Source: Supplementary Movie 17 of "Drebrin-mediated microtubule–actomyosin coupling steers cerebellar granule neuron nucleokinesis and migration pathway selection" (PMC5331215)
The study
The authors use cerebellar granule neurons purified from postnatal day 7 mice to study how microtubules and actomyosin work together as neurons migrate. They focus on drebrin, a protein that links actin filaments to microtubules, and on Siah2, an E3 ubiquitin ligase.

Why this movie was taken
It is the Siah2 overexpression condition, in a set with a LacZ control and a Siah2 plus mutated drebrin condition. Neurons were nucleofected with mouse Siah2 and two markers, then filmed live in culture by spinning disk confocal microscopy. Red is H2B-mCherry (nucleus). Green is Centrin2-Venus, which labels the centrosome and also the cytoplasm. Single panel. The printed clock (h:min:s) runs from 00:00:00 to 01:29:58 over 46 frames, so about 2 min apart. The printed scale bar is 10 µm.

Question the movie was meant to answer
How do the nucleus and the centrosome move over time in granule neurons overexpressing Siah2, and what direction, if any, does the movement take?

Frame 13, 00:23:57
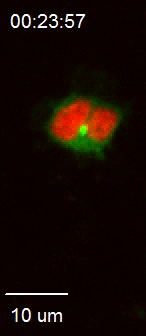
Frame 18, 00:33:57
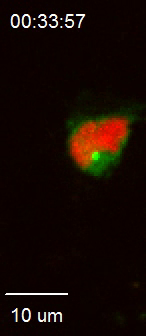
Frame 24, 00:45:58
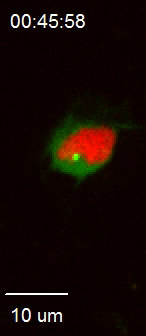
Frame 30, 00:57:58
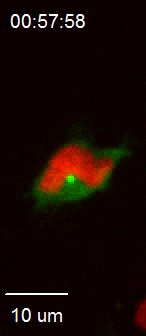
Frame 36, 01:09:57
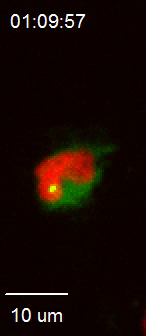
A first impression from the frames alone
Advance occurs when the nucleus elongates and stalls when it compacts, in about three rounds. Seen: the cell advances at about 24-34, 54-60 and 72-82 min, and in each window the H2B mass stretches or opens from a compact shape into an arch or bar. It stalls or backs up at about 46-54 and 62-70 min, when the H2B mass is compact and the soma rounder. This looks like a slow, irregular cycle of roughly 20-30 min. Inference: a contraction-relaxation cycle that drives nuclear steps may survive Siah2 excess, even though the centrosome lead and a stable direction do not. The notes describe each shape change but not this repeated pairing. Three rounds in one cell could be coincidence, and the final elongation to 90 min brings no further advance, which weakens a simple rule.

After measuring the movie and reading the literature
Nuclear stretching does not track this neuron's advance
In one neuron with excess Siah2 the nucleus changes shape a lot and the cell creeps forward in uneven steps, but measured over every frame no reliable link between the two, and no 20-30 minute cycle, could be detected.

Two tests come first because they limit everything else. A repeat in another Siah2-only cell cannot be run (no such movie), and a contraction cycle cannot be tested without actin, myosin or drug data. The correlation test, which could be run, came out against the claim.

The first reader saw a Siah2-overexpressing granule neuron advance when its nucleus opened and stall when it compacted, in about three rounds. The ingredients are real. The cell advances in 3 of 3 named windows (+2.8, +3.8 and +3.4 µm) and moves little or backward at 0-12, 34-46, 62-70 and 82-90 min. The lobed nucleus ranges in aspect ratio from 1.35 to 2.84 and is compact near 50 and 64 min.

The pairing does not hold. Aspect ratio clearly rises inside 1 of 3 advance windows, or 2 of 3 if the second is started two minutes early. The strongest elongation, at the end, accompanies raw retreat, and the elongated first 12 minutes bring almost no advance. Over 46 frames the aspect ratio against advance or speed gives r from -0.23 to +0.13, none significant. Opening of the arch and extension along the path do no better. A coupling of 0.5 would have been found in 93% of simulations, one of 0.3 in half. No 18-32 min period exceeds noise.

Some results lean the other way. Frames 13-40 alone give r up to 0.39 (p 0.14-0.26), and dropping the last six frames gives elongated frames 0.34 µm more advance per step (p 0.18). After subtracting one drifting speck, soma elongation reaches r 0.46 with advance, but p is 0.32 once all descriptors are counted. That correction also turns the final retreat into a small advance; the specks do not form a firm reference, so drift is unresolved.

In five other movies, one cell each, none shows a significant level link. Siah2 with resistant drebrin comes closest (r up to 0.57, p 0.07); LacZ and EB3M advance while rounding, the opposite sign.

Compact nuclei are also smaller and brighter (r -0.84), so overlap or rotation of lobes may explain part of the 'compaction' (inference).

The paper plots nuclear positions and randomised direction (Fig. 8c) and drug effects on velocity (Supplementary Fig. 2), but I found no shape-speed analysis. The nearest opened paper, on tumour nuclei in tight pores, reports speed peaks on rounding, the opposite sign.

Best reading: in this one cell shape and displacement vary largely independently, and selected coincidences looked like a cycle (about 75%).

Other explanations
1) Contraction-relaxation cycle driving nuclear steps survives Siah2 excess: about 4%. For: two rounds look right by eye. Against: no link, no period. It needs actin or myosin imaging and acute blebbistatin in Siah2 cells, none of which can be run from this movie. 2) Weak or mid-movie-only coupling: about 15%. For: frames 13-40 trend, windowed AR change p 0.13. Against: depends on dropping the first and last minutes; no test significant. 3) Projection of a lobed nucleus changing its apparent shape and centroid: likely contributes to some episodes, about 5% as the whole account. For: compact frames are smaller and brighter (area vs mean red r -0.84). Against: red is saturated at 255, and the centrosome also moves down in all three windows. 4) Stage drift creates the steps: about 5% as the whole account, cannot be fully excluded. Specks move about 5 px per frame; B and C share y steps (r 0.83, n=10), A and D 0.59 (n=6), A and B do not (-0.71, n=4); the cell shares none of them (A-cell r_y -0.02, n=29). Subtracting speck A changes the windows (24-34 min +1.5, 46-54 -2.7, 54-60 +6.2, 80-90 +1.7 µm, so the final retreat is not robust). After that correction major-axis r reaches 0.41 and soma AR 0.46 with advance, in favour of the claim, but the max-statistic p over all descriptors is 0.32.

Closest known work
PMC6627020 (opened) is nearest: HT1080 tumour cells in tight 3D pores show speed oscillations tied to nuclear deformation and recoil. Same: nuclear shape paired with stepwise speed. Differs: acceleration accompanies nuclear ROUNDING, under confinement; wide pores lacked both. The present claim has the opposite sign and fails measurement, so nothing is left as new. PMC4289176 (opened by keyword): actomyosin-driven saltatory two-stroke motility in granule neurons; no shape-speed rule in the passages read. PMC5331215 (opened): randomised direction with Siah2 excess. PMC11310688 (opened by keyword): Nesprin-2 and motors in granule cell nuclear migration; no shape-speed coupling in the passage returned. PMC2581918 (abstract only): Dictyostelium couples cell shape to motion.

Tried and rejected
AR, major axis, soma AR, solidity and extent along travel, as level and as change, over 2, 4 and 6 min; four thresholds; subsets 1-46, 13-46, 1-40, 13-40, 17-46; circular-shift window test; thirds by AR; power simulation; AR(1) periodicity test; speck-based drift correction. Lags of -10 to +10 min: mostly negative, e.g. AR level -0.27 at +6 min; AR change +0.31 (p 0.03) at -8 min and -0.36 at -4 min; none corrected for many tests, none taken as a finding. Soma AR after speck correction (r 0.42, nominal p 0.00 at 4 min) did not survive the max-statistic (p 0.32). First tracking of the Siah2+NxN nucleus was lost after 3 frames and was redone. Other-movie tracks are one cell each and may be clipped by the printed clock or scale bar.

